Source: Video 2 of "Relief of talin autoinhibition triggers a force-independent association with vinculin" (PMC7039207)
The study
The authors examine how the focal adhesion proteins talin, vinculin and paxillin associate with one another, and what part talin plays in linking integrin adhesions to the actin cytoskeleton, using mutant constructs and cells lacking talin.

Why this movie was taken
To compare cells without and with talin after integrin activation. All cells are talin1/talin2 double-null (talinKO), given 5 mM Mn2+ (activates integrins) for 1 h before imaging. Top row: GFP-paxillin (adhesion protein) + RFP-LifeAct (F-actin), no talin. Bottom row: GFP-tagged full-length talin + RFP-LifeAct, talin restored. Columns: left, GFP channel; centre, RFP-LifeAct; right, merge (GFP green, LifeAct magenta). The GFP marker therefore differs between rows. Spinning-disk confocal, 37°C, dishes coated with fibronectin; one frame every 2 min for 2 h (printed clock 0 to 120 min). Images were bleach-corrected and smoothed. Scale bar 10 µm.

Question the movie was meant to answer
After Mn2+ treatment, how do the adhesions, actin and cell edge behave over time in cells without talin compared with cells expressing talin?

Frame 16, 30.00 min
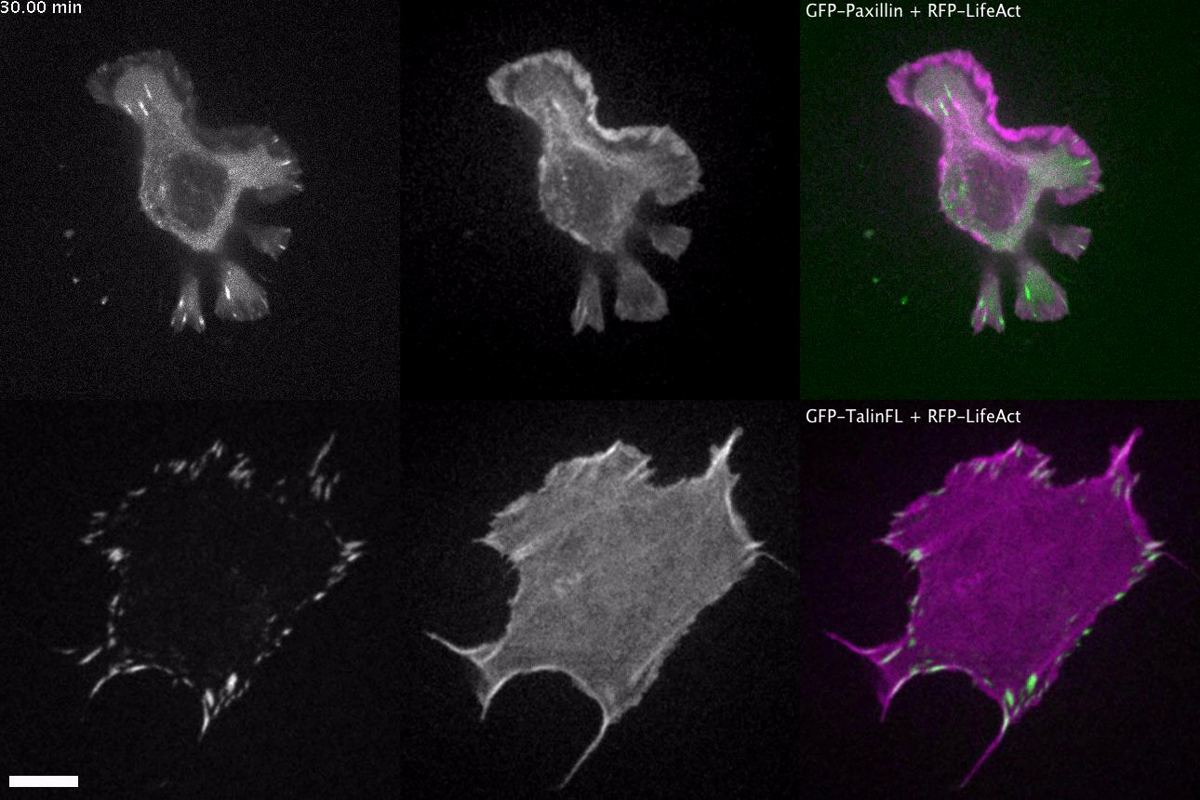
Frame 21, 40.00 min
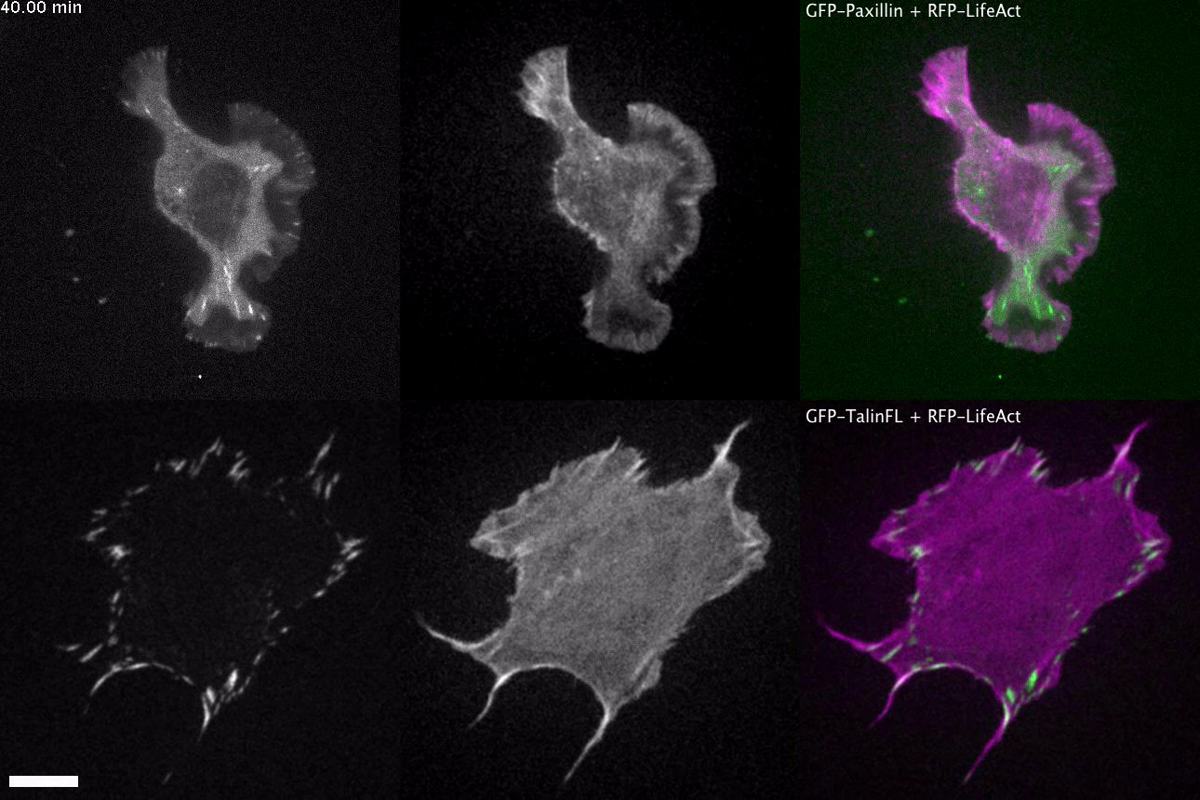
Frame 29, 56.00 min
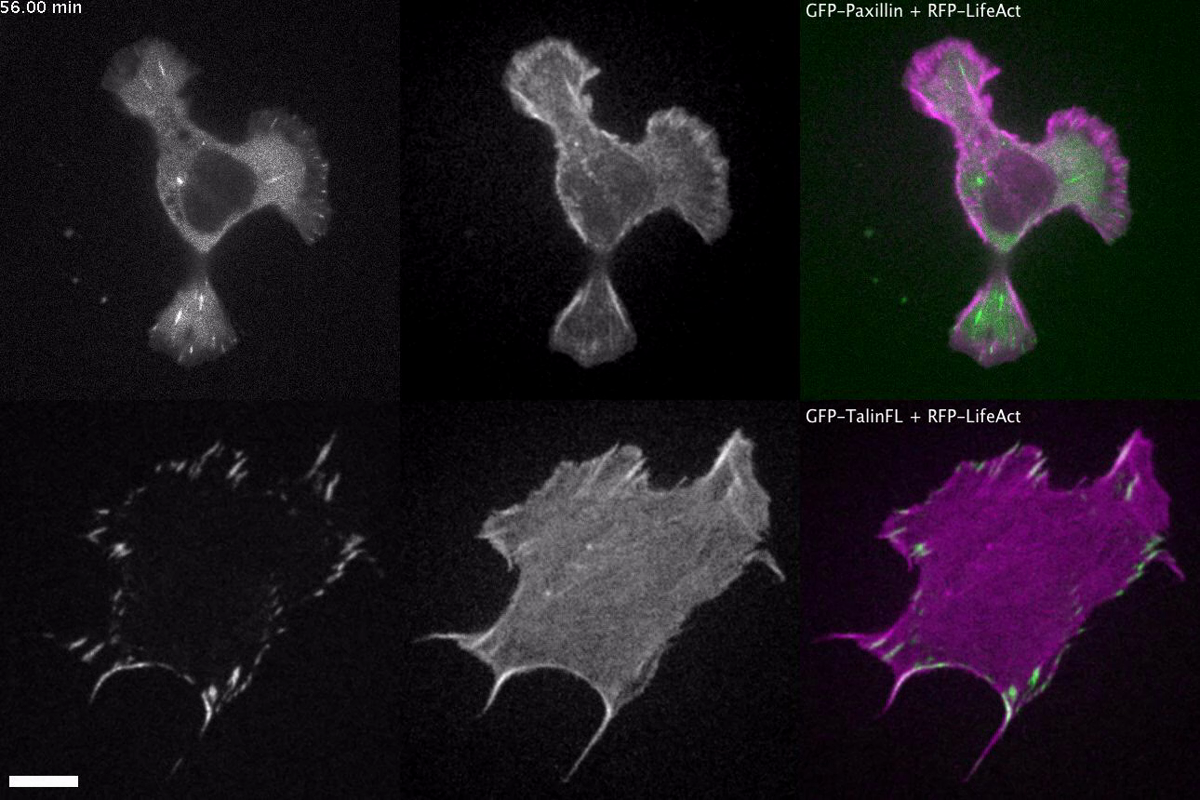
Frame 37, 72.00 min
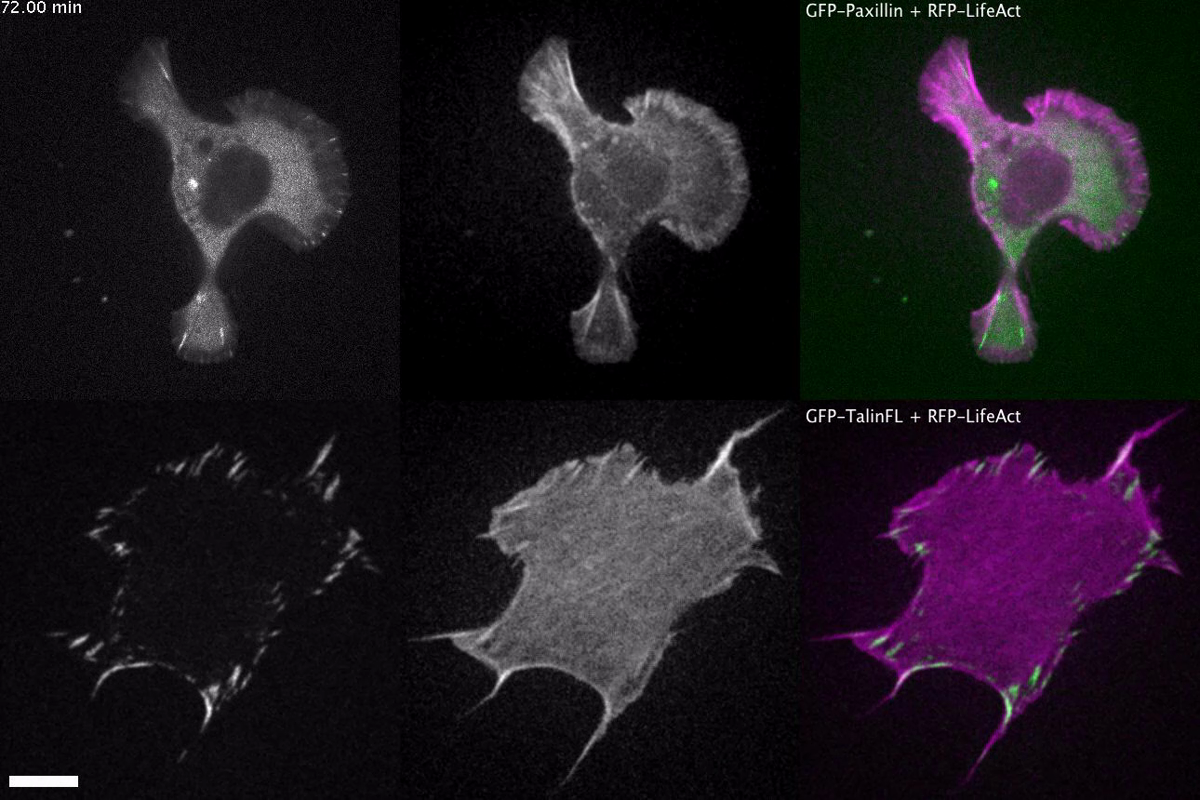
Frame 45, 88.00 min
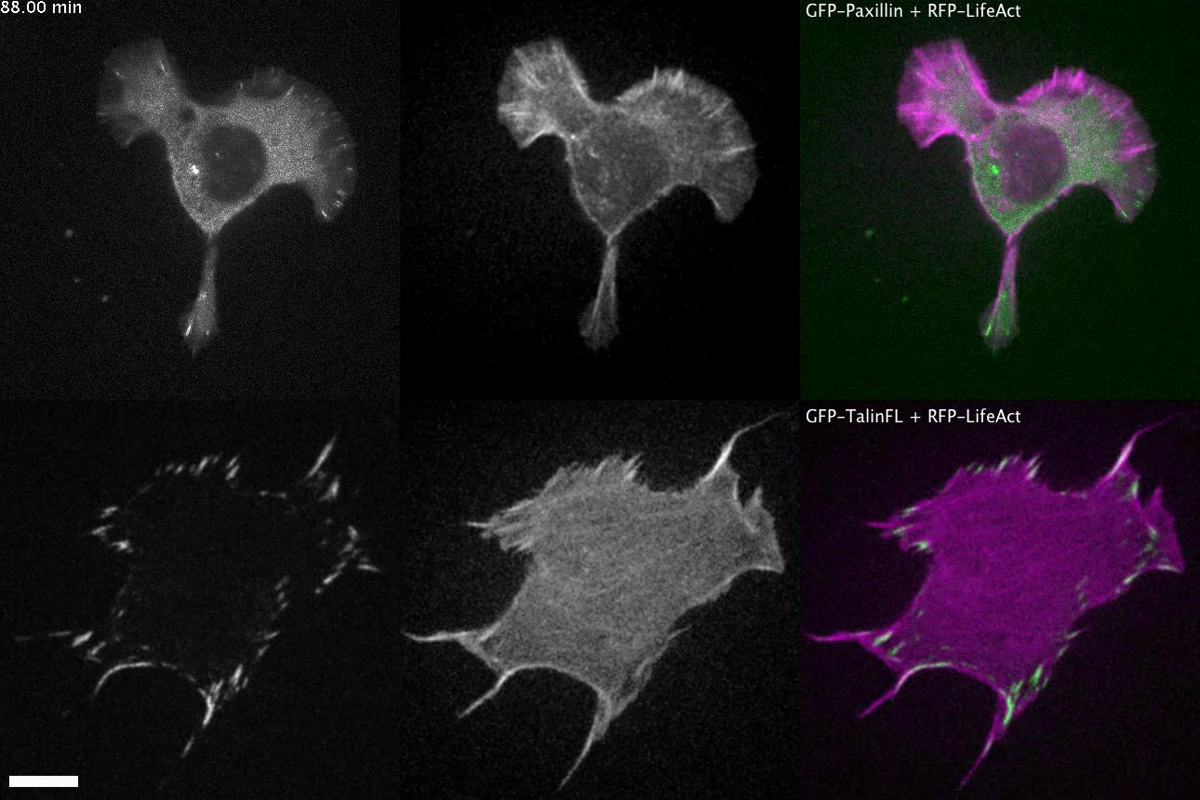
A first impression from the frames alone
A bright juxtanuclear paxillin focus appears and persists without talin. The notes cover edge adhesions but not this structure. Small paxillin dots beside the nucleus give way, by about 34-40 min, to one compact focus, which is then the brightest paxillin signal in the cell body. It stays beside the nucleus to 120 min, follows it when it moves, and outlasts most peripheral streaks. It is too fixed to the nucleus to be an ordinary matrix adhesion. In other cells paxillin has been reported at the microtubule-organising centre and linked to Golgi or trafficking functions. Here it could be a centrosomal pool, a recycling compartment holding adhesion proteins from collapsed lobes, or an aggregate of overexpressed GFP-paxillin. It lies behind the nucleus relative to the persistent lamella, so it could also report polarity.

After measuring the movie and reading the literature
Paxillin spot beside nucleus, possibly the centrosome
In one filmed cell without talin, the adhesion protein paxillin sits in one bright spot that stays beside the nucleus for at least 88 minutes; it may be the centrosome, and its apparent birth is mostly a change in which slice of the cell is imaged.

Paxillin is usually read as an adhesion protein, and this movie was made to show how fast paxillin adhesions turn over without talin. The one filmed talin-null cell also holds a second pool. From about 32 min to 120 min (45 of 45 frames) a compact GFP-paxillin focus lies beside the nucleus. It is the strongest compact paxillin spot in 39 of those frames and generally far above 658 control points.

What cannot be settled comes first. No centrosome marker, z-stack, FRAP or GFP-paxillin cell with talin is available, so identity, cause and any role of talin or Mn2+ are untested. Only 1 of 5 stills of other talin-null, Mn2+-treated cells shows a matching focus; 2 of 6 cells is the whole count.

It is not a matrix adhesion: it travels 10 µm with the nucleus, 1.7 +/- 0.3 µm from the nuclear edge, without LifeAct enrichment. Two points fit it better than a round or elongated spot in 24 of 45 frames; synthetic round spots did so in 4 of 45 and true doublets in 35 of 45. A centriole pair would do this, and so could an irregular clump.

The first reader's story of its birth is weak. The earlier dots lie over or under the nucleus and vanish as the nucleus turns into a sharp dark disc and vacuoles appear; focus brightness tracks that change (Spearman -0.79). The optical section through the cell body probably changed as it settled. No dots were seen converging. Against a pure section effect, some brightening remains after allowing for nuclear contrast (0.53). Against feeding by collapsed lobes, the focus dims after the lower lobe is lost.

The source paper shows the structure twice without comment: as a streak in the Fig. 7A time-colour map of this cell and as a focus at the nuclear edge of a second cell in Fig. 6C. The passages searched do not mention it.

Centrosomal paxillin is already reported, nearest in airway smooth muscle cells (PMC6525254) and, by review, in T cells (PMC5316197). What may be new is only the setting: a live cell without talin. I put the centrosome at about 0.55 and an aggregate, the main rival, at about 0.27. Gamma-tubulin co-label, FRAP and z-stacks of endogenous paxillin would decide. A new case of a known kind, of modest interest.

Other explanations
1. Overexpression aggregate or aggresome (which could itself sit at the centrosome), about 0.27. For: very bright, stable, clipped GFP-paxillin from transient transfection; the second case, by its legend, also expresses GFP-paxillin; the one cell stained for paxillin rather than labelled GFP-paxillin (Fig. 6D) shows no clear focus; an irregular clump could pass the doublet test. Against: single, tightly tied to the nucleus. Not excluded.
2. Recycling endosome/Golgi/lysosome pool fed by collapsed lobes, about 0.13. For: vacuoles nearby; diffuse juxtanuclear patch in Fig. 6B/7B. Against: no dots seen converging; excess falls, not rises, after the lower lobe is lost.
3. Matrix adhesion under the cell, under 0.03: it moves 10 µm with the nucleus and has no actin.
4. Noise, compression, repeated frames, under 0.01: minimum frame-to-frame difference 8.6 grey levels; control points in a check.
5. Polarity report: it lies behind the nucleus relative to the right lamella in 1 cell, with another lobe on its own side; no inference.
6. Talin loss or Mn2+ as cause: untestable here.

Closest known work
NEAREST: PMC6525254 (opened): wild-type paxillin at the centrosome of human airway smooth muscle cells, lost in S272A; pS272-paxillin at spindle poles, dependent on Plk1. Same: paxillin at the centrosome of an adherent cell. Differs: fixed cells, mitosis-focused, talin not manipulated. Left as new: only the setting, a live cell lacking talin with the focus kept for 88 min, and only if the focus is the centrosome.
PMC5316197 (review, opened): paxillin constitutively at the MTOC in T cells and binding gamma-tubulin (citing Herreros 2000); paxillin inhibits HDAC6 and regulates the Golgi (citing Deakin & Turner 2014). Differs: lymphocytes; primary papers not opened.
PMC12240322 (opened): centrosomal CEP290-APC stabilises paxillin at adhesions; passages read do not put paxillin at the centrosome.
PMC4749545 (opened), earlier Mn2+ talin-null spreading: no match for the terms searched. PMC4895192, PMC9016114 (opened): no match.

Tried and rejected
Dots merging into the focus: none seen. LifeAct co-enrichment: none. Lobe loss feeding the focus: it dims instead. Single round spot: rejected in 24 of 45 frames with a 4 of 45 false rate. Stage drift: 1-4 px for the one speck followed throughout; other matches jumped between objects. Backward tracking and nucleus segmentation before about frame 15 are unreliable and not used; faint blobs in frames 7-9 and 15-16 are not proof of earlier presence. Dot counts after about frame 31 are ignored because the region strays onto lamella. Searches on MTOC, Golgi, condensates gave few relevant open papers.

